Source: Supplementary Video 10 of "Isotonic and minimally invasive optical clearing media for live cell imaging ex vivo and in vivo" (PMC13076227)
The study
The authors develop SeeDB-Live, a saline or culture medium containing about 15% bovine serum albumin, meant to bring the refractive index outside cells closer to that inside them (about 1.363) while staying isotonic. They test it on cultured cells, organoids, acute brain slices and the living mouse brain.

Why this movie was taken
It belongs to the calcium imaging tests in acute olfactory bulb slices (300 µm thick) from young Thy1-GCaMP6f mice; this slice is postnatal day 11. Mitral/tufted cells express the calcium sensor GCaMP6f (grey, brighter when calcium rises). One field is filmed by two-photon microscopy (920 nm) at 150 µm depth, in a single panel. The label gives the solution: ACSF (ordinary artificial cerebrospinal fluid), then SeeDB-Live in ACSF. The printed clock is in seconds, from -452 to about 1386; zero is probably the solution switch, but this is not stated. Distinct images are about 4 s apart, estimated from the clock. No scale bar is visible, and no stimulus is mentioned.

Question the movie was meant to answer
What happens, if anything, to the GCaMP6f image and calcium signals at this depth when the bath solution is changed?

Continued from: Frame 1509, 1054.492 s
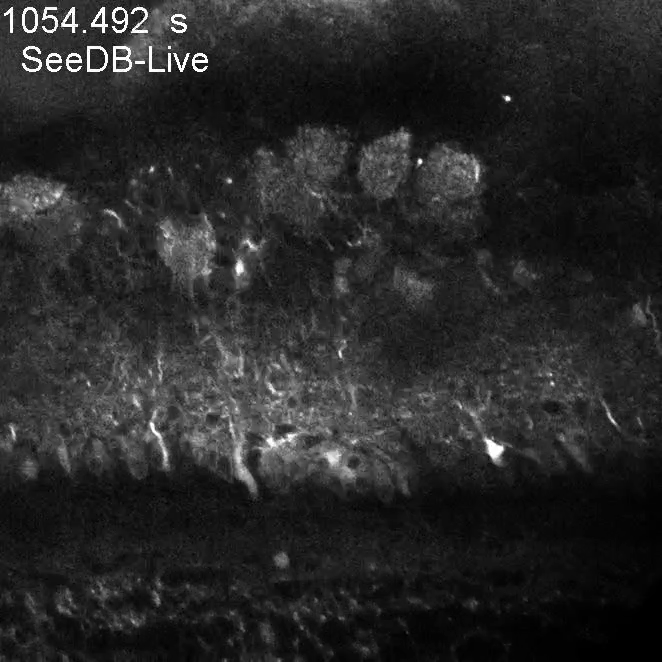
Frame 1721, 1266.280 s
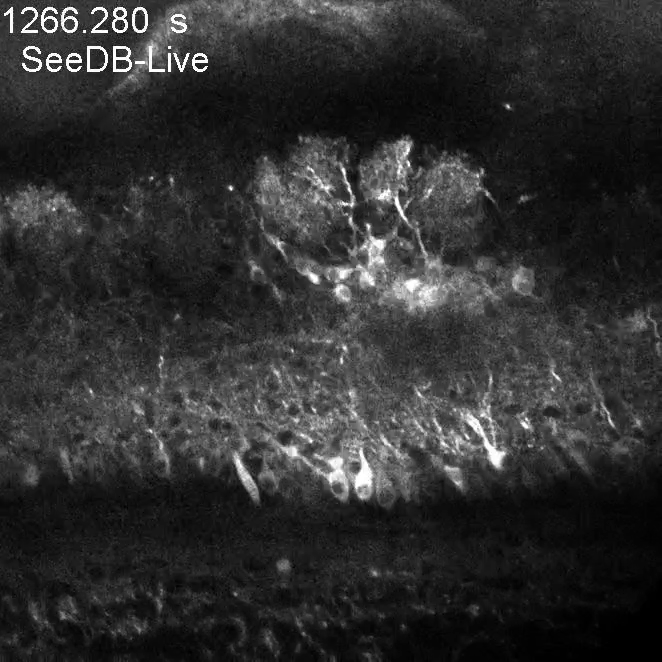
The tufted cells beneath the central glomeruli now burst together again and again. After scattered firing (a lone probable tufted cell in the external plexiform layer at 1090 s, two or three mitral cells at 1122-1126 s), the cluster blazes at 1142 s with thick apical dendrites climbing into the tufts above, mitral somata and plexiform neuropil, and is nearly dark 4 s later. It lights again at 1190-1194 s. There the tufted cells are already bright at 1190 s and the deeper left-central glomerulus peaks a sample later, with a mitral soma. Between bursts the fan-shaped glomerulus flashes on its own, and by 1230 s only a few mitral somata are bright.

At 1266 s the cluster blazes once more, about as strongly as at 1050 s, sending apical dendrites into several neighbouring tufts, while central mitral somata light too. The deeper glomerulus rises only modestly. Each burst thus spans cells of different glomeruli. How they are linked is not shown: direct synapses between tufted cells were not found within glomeruli in other slices (PMC8664379), so spillover or a shared input is likelier.

The cluster was dark at 1230 s and granule-layer strands do not brighten, so calcium best explains it. Excitability thus persists about 20 minutes after the probable switch.

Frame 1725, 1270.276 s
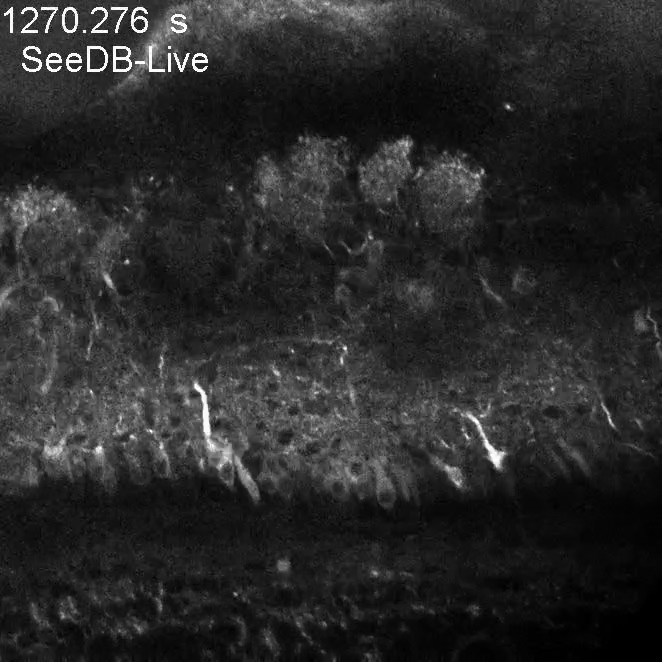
The burst shared by the tufted cells ends within about 4 s, and calcium is raised in output neurons further left. The cluster beneath the central glomeruli falls to faint outlines, and its thick apical dendrites vanish from tufts that keep their resting glow. Two central mitral somata darken too, so spiking has probably stopped in most of these cells.

To the left, a mitral cell lights along its thick apical dendrite, with more mitral somata beside it and curved dendrites and tuft tissue beneath the leftmost glomerulus. It is tempting to see a leftward handover, as after the 743 and 1050 s bursts. But this mitral cell had already flashed at 1258 s, before the burst, and across the cluster's bursts the left-hand cells are no more active just afterwards than during the burst itself. Independent firing on the left is the simpler reading.

One mitral cell to the right stays bright with its dendrite, so shutdown is cell-specific. Granule-layer strands hold still, arguing against drift.

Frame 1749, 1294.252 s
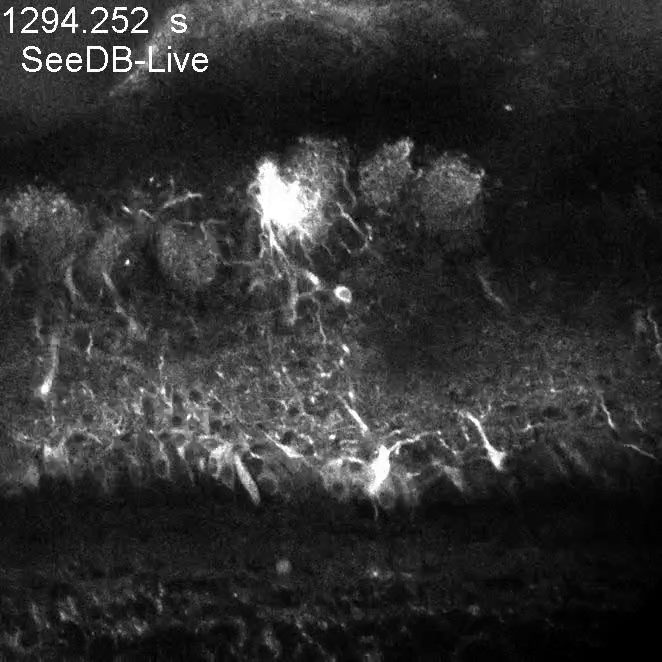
The output neurons build a shared burst over about 8 s, slowly enough to see some of its order. After 1270 s activity thins to a few cells: a thin branched process beside the fan-shaped glomerulus lights at 1278 s, and by 1282 s it is gone while a thicker curved process nearby is lit. At 1286 s many dendrites in the central external plexiform layer, several mitral somata and a probable tufted cell just below the deeper left-central glomerulus light while the glomeruli stay dim. At 1290 s the whole fan-shaped glomerulus brightens and the deeper left-central one starts to. By 1294 s the latter blazes, with dendrites at its base, a probable tufted cell with a dark nucleus and a mitral cell with long lateral dendrites, while the fan-shaped tuft fades.

Mitral and tufted cell spiking may therefore help recruit the tufts, through dendritic glutamate release, though successive independent events remain possible. The right-hand mitral cell hardly varies, suggesting sustained calcium or high expression, although it is bright enough to be partly clipped in the display, which could hide small transients. Granule-layer strands do not brighten, again favouring calcium over optics.

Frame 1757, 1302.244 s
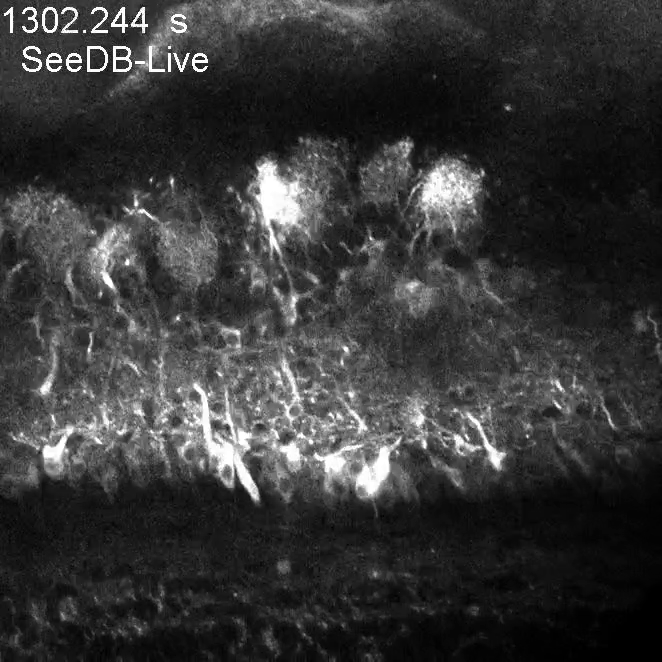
The output neurons sustain this burst instead of ending it, and it recruits more glomeruli on both sides. The deeper left-central tuft stays intense through 1298 and 1302 s, although it is so bright that the display would hide a partial fall. GCaMP6f decays too fast for one brief event to explain this, so its cells probably keep spiking or fire repeatedly. Collapse within 4 s is therefore not a fixed feature of these bursts.

At 1298 s, probable tufted cells beneath the right-end glomerulus light with nearby plexiform neuropil, as that glomerulus starts to brighten. By 1302 s its tuft is brighter still, at about two and a half times rest, while many of those cells have dimmed. This order fits tufted cells driving the tuft, but does not prove it. The glomerulus between stays dim, so activity does not simply spread to the nearest neighbour.

Also by 1302 s, left-central mitral cells light along thick apical dendrites, a far-left mitral soma brightens, and the fan-shaped glomerulus relights beyond its 1290 s level, with a crescent-shaped tuft lit to its left. Granule-layer strands hardly change, again favouring calcium over clearing.

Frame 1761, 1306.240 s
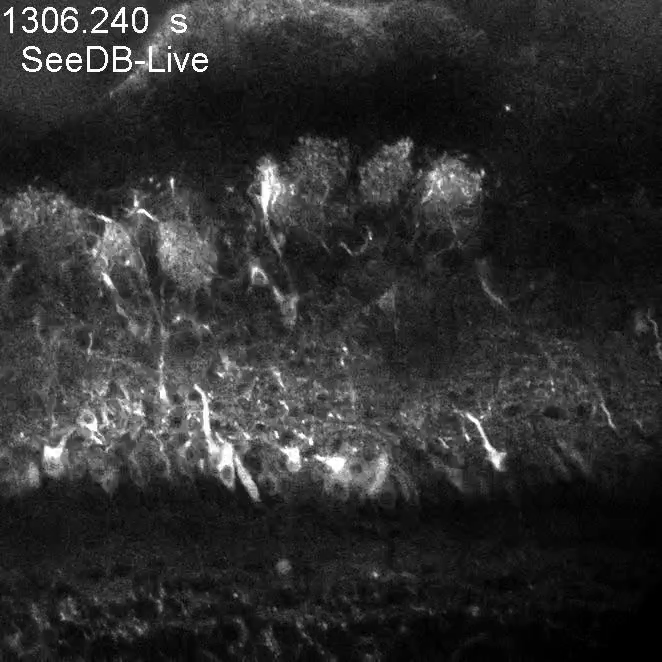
The burst that had held since about 1294 s now winds down unevenly, suggesting that its cells stop spiking at different times. Calcium falls across most of the deeper left-central tuft, leaving a bright streak along its left edge that continues into a dendrite below. This is probably one cell's apical trunk, still firing or recovering slowly because thick dendrites have less membrane for extrusion per volume. The right-end glomerulus also dims and most of its basal dendrites disappear. A large central mitral soma fades with its side dendrite, as does the plexiform neuropil around it.

Other cells stay active or join in. A probable tufted cell with a dark nucleus lights below the deeper glomerulus. Farther left, a long apical dendrite brightens through the plexiform layer, and the fan-shaped glomerulus and the crescent-shaped tuft beside it rise slightly further. Left-central mitral cells and their thick dendrite remain bright, perhaps through continued spiking. Granule-layer strands hold steady, so cell-specific calcium recovery explains this better than optics.

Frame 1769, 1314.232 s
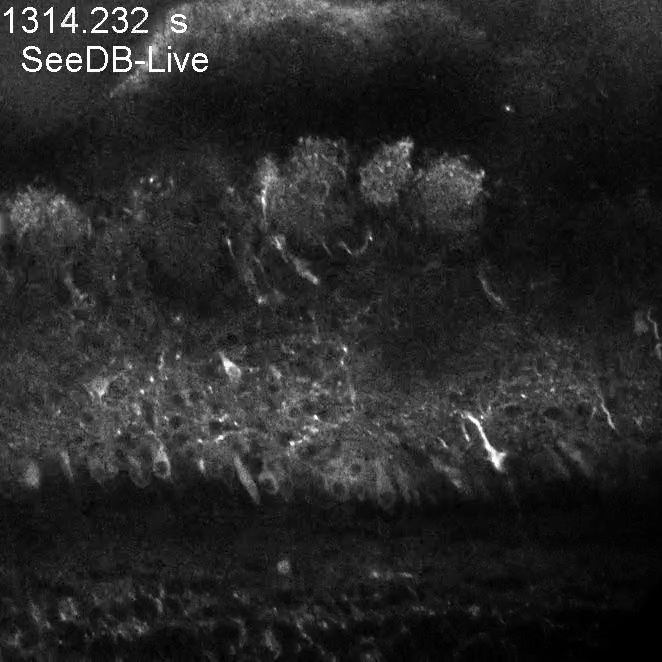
The burst finishes in stages, and the output neurons settle into a quiet state with only scattered activity. By 1310 s the left-central mitral cells and their thick apical dendrite are dark, so their firing has probably stopped. The fan-shaped glomerulus has mostly faded, while the crescent-shaped tuft to its left keeps a bright trunk. A central mitral soma and the plexiform neuropil also lag, then dim by 1314 s, when both of these tufts almost vanish. The row's other glomeruli keep a granular resting glow, so these two probably have lower resting calcium or less sensor, and stand out only when active.

A probable tufted cell in the external plexiform layer runs on its own schedule: its soma and apical dendrite light at 1310 s and are weaker by 1314 s, when a triangular cell farther left appears. The streak beside the deeper left-central glomerulus persists faintly, which favours continued firing or high expression over slow recovery alone. Granule-layer strands barely change, so the quieting is cellular rather than optical.

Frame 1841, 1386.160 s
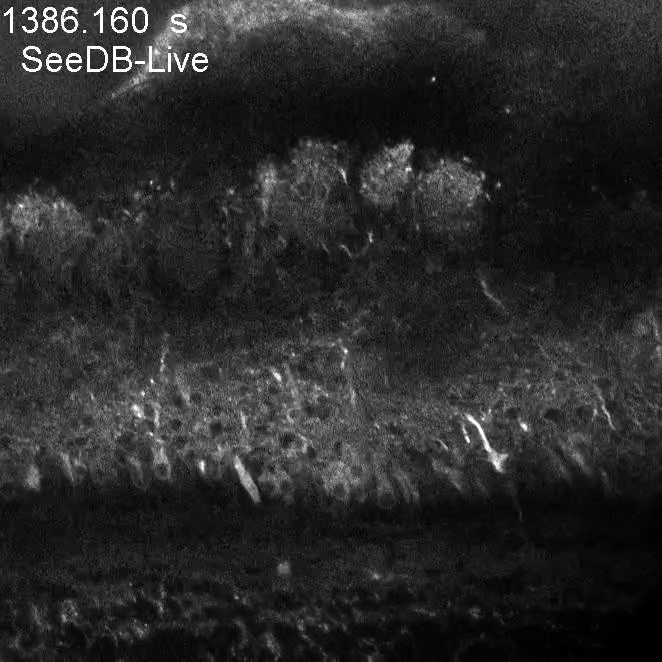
The output neurons still fire in separate glomerular groups some 23 minutes after the probable switch, then fall quiet. At 1318 s the crescent-shaped tuft at the left lights with mitral cells below it. At 1326 s the streak beside the deeper left-central glomerulus brightens along a longer dendrite. It is dim by 1338 s, so repeated firing explains it better than high expression. At 1338 s tissue under the leftmost glomerulus blazes to nearly four times its resting level, with dendrites at its base, its largest event in the movie. It is dark 4 s later, when the crescent-shaped tuft lights again with left-hand mitral cells. At 1350 s the fan-shaped glomerulus glows modestly and a central mitral cell lights along two long lateral dendrites, probably through propagating spikes. The crescent tuft flares again at 1366 and 1374-1378 s, with descending dendrites and the same left-hand mitral cells, so these probably serve that glomerulus.

By 1386 s these have recovered, while resting tufts and granule-layer strands stay clear. SeeDB-Live thus appears to give lasting optical access without abolishing excitability or calcium clearance. Active glomeruli here flash about three times a minute, close to the rate of the left-hand glomeruli in ACSF, though the plane differs.

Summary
Mitral and tufted cells, the bulb's output neurons, gather input in glomeruli and interact through lateral dendrites in the external plexiform layer. In ACSF their tufts look hazy and few somata are visible, yet two left-hand glomeruli flash repeatedly, about two to three times a minute. Around the switch at 0 s the plane shifts and every layer dims. The deeper layers regain their ACSF brightness only at about 200 s, then brighten until roughly 800-1000 s as tufts, mitral somata and deep strands emerge.

Glomerular flashes continue through the switch (47, 111 and 191 s). The deeper left-central glomerulus flares many times from then on, single mitral cells light with their dendrites, and from about 687 s bursts spread widely (743, 855, 931, 1050, 1142, 1190, 1266 and 1294-1306 s). Most collapse within 4 s; the last persists and ends in stages. Spikes probably drive the calcium entry, while glutamate and gap junctions may recruit sister cells. Reversible events continue to about 1378 s, and resting structure remains clear at 1386 s.

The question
Partly. After SeeDB-Live arrives, the GCaMP6f image at 150 µm first dims, then becomes brighter and more detailed: by the end, resting brightness is about two times its ACSF value in the central glomeruli and about three in the deeper layers, and fine detail rises more. This fits reduced scattering, but the plane shifts and the tissue drifts, so the optical gain cannot be isolated. Calcium signals persist and recover for about 23 minutes, shown by the 931 s flare gone at 935 s and by the 1266 s burst largely gone at 1270 s. The neurons therefore remain excitable. Active glomeruli flash at similar rates before and after (two to three per minute), which argues against a large change, but they are not certainly the same glomeruli, this movie has no washout, and 4 s sampling misses most timing. In the authors' companion slice at 100 µm, mitral cells flash in ACSF, in SeeDB-Live and after return to ACSF, which supports preserved, reversible function.

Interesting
1. Bursts recruit changing sets of cells. The deeper left-central glomerulus flares at 931 and 1294 s but little or not at all at 1050, 1142 and 1266 s, when tufted cells dominate. Several excitable groups may be loosely linked. I am confident of the changing membership, but not of who leads; faster imaging with glutamate or gap-junction blockers would test this.

2. Bursts spanning many cells become obvious only minutes after the switch. Clearing may simply reveal them, or albumin might raise excitability, for instance by binding free calcium. The companion slice also shows more detectable mitral activity in SeeDB-Live than in the first ACSF period, but its planes differ too. I cannot choose between these. Cell-attached recordings before, during and after washout, with free calcium measured and matched, would separate them.

3. Two mitral profiles stay bright: a slender one that flickers modestly, and a right-hand cell whose signal is partly clipped by the display from about 850 s, so transients could be hidden. They may have high expression, sustained firing or damage from slicing. Persistence is fairly certain, its cause is not; tetrodotoxin, a calcium-insensitive reference label and a viability dye would distinguish these.

